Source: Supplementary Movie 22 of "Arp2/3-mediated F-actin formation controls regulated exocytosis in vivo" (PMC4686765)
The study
The authors dissect salivary glands from third-instar Drosophila larvae, keep them alive in culture and film single secretory granules by confocal microscopy. These granules are large (3-8 µm across) and filled with heavily glycosylated mucin cargo. The steroid hormone 20-hydroxyecdysone triggers their fusion with the apical plasma membrane, facing the gland lumen. The study tests what actin and its regulators do in this process.

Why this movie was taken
It is part of the set of gene knockdowns. Arp2, a component of the Arp2/3 complex that nucleates branched actin, is knocked down by RNAi in the salivary gland (c135-Gal4 driver, with dicer2 to strengthen the knockdown). The only marker is Sgs3-GFP (white), a fluorescent cargo protein that fills the granules; membranes and actin are not labelled. The authors take a change in a granule's brightness as the sign that it has fused. Single panel, a cropped close-up. The printed clock runs from 00:00:00 to 00:07:10, apparently h:min:s, so about 7 min. Scale bar 5 µm.

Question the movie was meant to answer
How do secretory granules and their cargo behave over time when Arp2 is knocked down?

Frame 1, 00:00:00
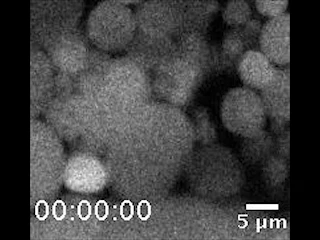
These are larval salivary gland cells packed with glue granules, vesicles full of the mucin Sgs3, here tagged with GFP. After an ecdysone pulse, a granule normally docks at the apical membrane, opens a fusion pore to the lumen, and in wild-type glands acquires an actin coat. That coat, working with myosin, is thought to stabilise the fused membrane and help drive out the viscous cargo. Knocking down Arp2 should deprive the granule of branched actin, so the movie asks whether cargo still leaves and whether fused granules keep their size and identity.

The authors' wider view of this gland shows the anatomy: the broad Sgs3 body along one border is the gland lumen, full of cargo already secreted, and everything above it lies in one cell. Round granules about 6-7 µm across sit deeper in that cell among dark, cargo-free gaps that are probably cytoplasm. Nearer the lumen, Sgs3-GFP fills a lobed body roughly 20 µm across. It is probably a swollen compartment overlapped by several granules, because separate granules occupied this place minutes earlier; without a membrane marker the boundaries are uncertain.

Two granules against this body differ sharply. One is very bright; it may have fused, or it may simply hold denser cargo. The other, beside the lumen, is dim, as expected of a mature, acidified granule, since acid quenches Sgs3-GFP in these glands [PMC9813115].

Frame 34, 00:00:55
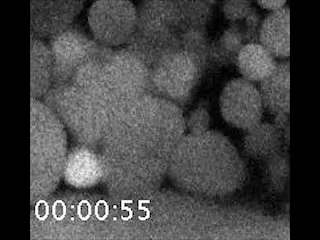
The dim granule beside the lumen has probably just fused with the apical membrane, and then swells instead of emptying. Its Sgs3-GFP roughly doubles within the first 5 s while neighbouring granules barely change. That is what a fusion pore would do if it let an acidic interior neutralise; a local shift into focus could contribute.

The signal peaks at once, then fades by about a quarter over the next 40 s as the granule becomes about a quarter wider by 00:00:55. Cargo is probably taking up fluid and diluting through the open pore, with membrane flowing in from the apical surface to cover the growth. The fading is less than that growth alone would give, so little mucin can have left, and nothing squeezes the granule smaller. Early swelling is not itself a defect: wild-type granules also gain roughly half their volume after fusion, and actin appears only some 50 s later [PMC10501449]. The test of Arp2 loss is what happens next.

The very bright granule stays bright without swelling, which weakens my suggestion that it had just fused; denser cargo now seems likelier.

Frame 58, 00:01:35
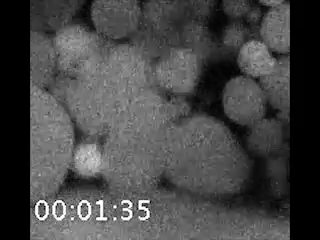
The fused granule keeps swelling when it should be emptying. In the authors' wild-type film, one granule brightens, rounds up and then shrinks away within about 90 s; here, 90 s after brightening, the granule is still full and has grown to about 13 µm across. Its Sgs3-GFP has stopped fading and even recovers slightly, so fluid is no longer simply diluting a fixed amount of cargo; more mucin may be coming in, from the lumen or from granules out of view. This fits a fused membrane lacking enough branched actin to resist expansion and squeeze, though actin is not visible here. Its border with the lobed body becomes hard to trace by 00:01:35, which overlap or focus could also cause.

The very bright granule's section shrinks gradually from about 6 to under 5 µm across, while its centre loses only about a seventh of its brightness. That could be a granule drifting out of the focal plane or one slowly giving up cargo; one plane cannot tell. No sudden loss of brightness marks an opening into its neighbours.

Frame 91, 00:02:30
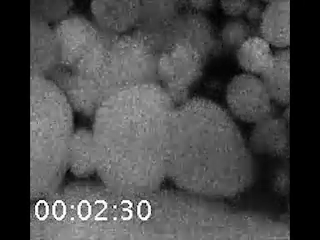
The very bright granule probably opens into the central Sgs3-filled compartment it touches, and its dense cargo mixes into that larger volume. It stays bright and elongates to about 7-8 µm until 00:02:15, then within 5 s its Sgs3-GFP falls by about a third, and by 00:02:25 it matches its neighbours although its length barely changes. Such fast equalisation without collapse suggests dilution through a wide opening rather than contractile expulsion. It fits compound fusion between granules, or fusion with already exocytosed membrane that lacks enough branched actin to stay separate. The central compartment has brightened by a few percent around this time and the large compartment on the other side has not, which points weakly to the central one as recipient. The earlier shrinkage and regrowth of the granule's section is best read as drift through the focal plane.

The lobed body meanwhile resolves into one smooth, rounded central compartment with several smaller granules above it, so it was never a single merged volume; rounding and focus change probably both contribute. The swollen granule stays dimmer than this compartment across a traceable border and still does not empty.

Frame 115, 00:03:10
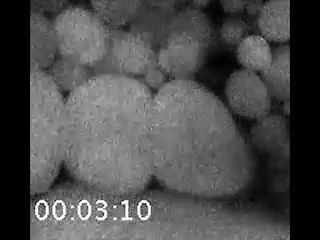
The central compartment has probably now absorbed the very bright granule's remains. The granule stays a distinct lobe until 00:02:40; within 5 s it is gone, and the central compartment bulges smoothly into its place and meets the neighbour on the far side, leaving only small cytoplasmic clefts. Content equalised first and shape followed about 25 s later, as expected if an opening widens and membrane tension rounds off the merged body. Little branched actin would be there to hold the two membranes apart.

The swollen granule then enlarges in a step. Between 00:02:55 and 00:03:05 it gains a lobe at the end nearest the central compartment, and Sgs3-GFP there rises by more than a tenth, while its far end changes only slightly and the central compartment and unfused-looking granules stay constant. So local and quick a gain suggests that it took in another cargo-filled granule lying mostly out of plane; a flow of mucin from the central compartment is less likely, since the notches between them persist and the central brightness does not drop, although their border is briefly faint. Nothing visible shrinks to expel cargo into the lumen.

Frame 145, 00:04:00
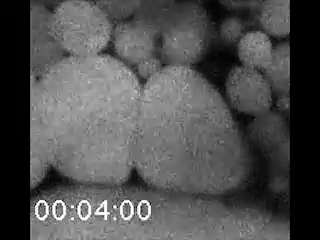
The fused compartments go on swelling and now crowd against one another. The swollen granule reaches about 16-17 µm across by 00:04:00, still full of Sgs3 and still bounded by notches, and from about 00:03:30 a thin dark seam separates it clearly from the central compartment. Two membranes with a little cytoplasm between them would look like this, so the pair is pressed together and not visibly merged.

On its other side the central compartment flattens against the large neighbouring compartment. Their contact broadens and the notch between them moves outward, but the wider view still shows both outlines and a dimmer Sgs3-GFP level in the neighbour, so this looks like tight apposition rather than merging.

A bright granule deeper in the cell is probably swelling too. It has widened from about 7 to 9 µm since 00:03:00 at nearly constant brightness, though focus may contribute, and around 00:03:40 the cytoplasmic gap closes as the central compartment bulges against it. The granule neither empties nor changes brightness sharply. Cargo keeps accumulating in enlarged compartments, as expected if fused membranes lack a branched-actin coat to restrain and compress them.

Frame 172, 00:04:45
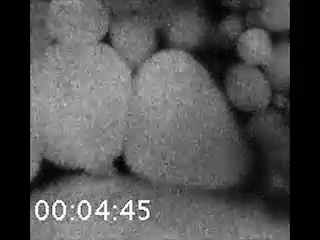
A small granule wedged in the cleft above the two largest compartments is probably fusing with the granule above it. They are two touching circles at 00:04:10; by about 00:04:20 the border between them is lost, and together they become teardrop-shaped. Granule-granule fusion would produce this, though focus drift could hide a border. If real, it shows membranes merging among granules, which a cortical actin coat may normally discourage.

The central compartment and the bright granule it presses against remain distinguishable. A faint border is traceable until about 00:04:15 and then fades, and their waist broadens, but the waist stays notched and the granule remains clearly dimmer than the compartment. An opening is therefore not shown; flattening and a tilted contact would also hide the border.

Towards the lumen, the cytoplasmic strip under the central compartment thins, and a stretch beside one cleft closes, leaving that cleft isolated. This brings the compartment close to the apical surface and could precede an opening, but no cargo is visibly lost. The swollen granule widens further, to about 18 µm, keeps its notches and seam, and still does not empty.

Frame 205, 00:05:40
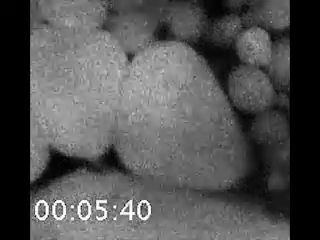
The swollen granule keeps growing against the central compartment without merging with it. It widens from about 18 to 20-21 µm, and the faint dark seam between them persists through 00:05:40 at the same contrast as at 00:05:00, with a notch at each end. Sgs3-GFP on the granule's near side nevertheless rises until it is slightly brighter than the compartment, and grades down toward the far end. Cargo flowing down a gradient from the compartment could not make the granule the brighter of the two, so the added mucin probably comes from elsewhere, such as fusions out of this plane; greater thickness or focus could also contribute.

On the lumen side, the compartment pulls away from the apical surface. The cytoplasmic gap reopens after 00:05:00 and rejoins the isolated cleft, so that contact was tight apposition rather than the start of an opening.

The teardrop granule rounds into a single body by about 00:05:05, which supports its fusion, and then loses sharpness, probably through focus drift. The bright granule keeps its waisted contact with the central compartment and stays dimmer than it, so their contents have not equalised.

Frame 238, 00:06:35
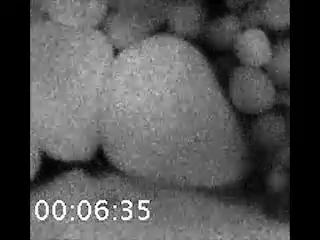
The swollen granule keeps expanding instead of emptying. It advances toward the central compartment, carrying both notches with it while its far edge stays nearly still, so it widens by roughly 7%, to about 22 µm. It also bulges into the cytoplasmic gap above. The unfused-looking granules nearby hardly change size, which argues against a general swelling of the tissue or a focus shift.

Its Sgs3-GFP does not dim as it grows, so it is probably gaining mucin as well as fluid, with membrane supplied from the fused surfaces. The side facing the central compartment is now clearly brighter than the compartment itself, and the seam between the notches is still traceable. Two bodies that differ in brightness across a persistent seam are probably not openly connected, so cargo is not simply passing from one to the other.

The bright granule beyond the compartment looks rounder, with a partial border, which favours close contact over fusion, though focus may contribute. Nothing visible contracts to expel cargo, consistent with insufficient branched actin.

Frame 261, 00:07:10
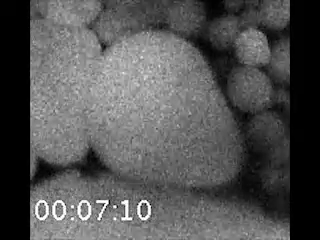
The swollen granule ends the movie still enlarging and still full of mucin. It has gained perhaps another 5% in width, to about 23 µm, pushing its side of the shared border and both notches toward the central compartment, while its upper edge domes outward. The compartment's free lobe narrows and sags toward the lumen, thinning the cytoplasmic gap without clearly closing it, so pressure in the growing granule is probably displacing its softer neighbour.

The seam between granule and compartment remains faintly traceable until about 00:07:05 and is hard to see at 00:07:10, which is too brief to call merging. Sgs3-GFP near this border is clearly brighter in the granule than in the compartment, so the two contents have not equalised, and the granule's extra mucin probably came from out-of-plane fusions or the lumen. The bright granule beyond the compartment again shows a distinct border with it.

Across seven minutes, no fused granule visibly squeezes its cargo out. Cargo is held in expanding compartments that crowd together yet mostly keep their identity, consistent with Arp2-dependent actin normally restraining and compressing fused granules, though actin was never imaged here.

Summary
Larval salivary gland cells package Sgs3 mucin into large granules that fuse with the apical membrane. In wild-type glands, an actin coat with myosin then stabilises the fused membrane and helps expel cargo. Arp2 knockdown should deplete the branched actin. The authors' wider view shows that the crop is one cell bordering the Sgs3-filled lumen.

One dim granule beside the lumen doubles in brightness within 5 s of the start, probably as a fusion pore neutralises its acidic interior. It then expands instead of emptying: about 9 µm across at 00:05, 13 µm at 01:35, 16-17 µm at 04:00 and 23 µm at 07:10. A nearby granule that looks unfused stays near 6.5-7 µm, so the change is not a general swelling or zoom.

A very bright granule loses its excess Sgs3-GFP signal within 5-10 s after 02:15, and the central compartment occupies its place by 02:45, probably after compound fusion. Two smaller granules probably fuse with each other from about 04:20. The largest compartments press together from about 03:00, yet stay separate: the notches persist, and a seam divides the swollen granule from the central compartment almost to the end. No fused granule visibly contracts.

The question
The movie answers this partly. With Arp2 knocked down, a probably fused granule keeps Sgs3-GFP, swells severely and crowds against neighbours (00:01:35, 00:04:00, 00:05:40, 00:07:10), and at least one small granule is probably absorbed by a larger compartment (02:15-02:45). In the authors' wild-type film, one granule brightens, rounds up and empties within about 90 s. Brief swelling after fusion is normal [PMC10501449]; here it continues for seven minutes. Cargo release is not seen, though slow leakage cannot be excluded. This fits branched actin limiting expansion and supporting expulsion.

Fusion itself is inferred: no membrane or actin marker shows the pore or whether an actin coat is missing. One plane from one gland, without a matched control or a measure of knockdown, cannot establish how typical this is or that Arp2 loss is the cause.

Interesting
1. The swelling granule also gets brighter, partly in a step between 02:55 and 03:05, and ends brighter than the compartment it presses on. Fluid entry alone would dilute Sgs3-GFP, so cargo probably arrives from the lumen or from granules out of plane. I am fairly confident of the change and unsure of its source; focus and residual pH change could contribute. Volumetric imaging with photoactivatable Sgs3 could trace it.

2. The giant compartments do not merge, whereas the small bright granule is absorbed within about 30 s. In the wider view the swollen granule and the central compartment stay distinct for more than six further minutes, and their brightness diverges. Tight apposition therefore looks more likely than an opening; my confidence is moderate to high. Why some membranes fuse and others only touch is open. A membrane marker, with bleaching of one compartment, would test for exchange.

3. Another small granule, beside the unfused-looking ones, stays brighter than they are throughout. Granules may differ in cargo density or in acidity before fusion, since Sgs3-GFP is quenched as glue granules acidify [PMC9813115], or this one may have fused and stalled without swelling. My confidence is low. A pH-insensitive cargo tag plus an extracellular dye would separate these.

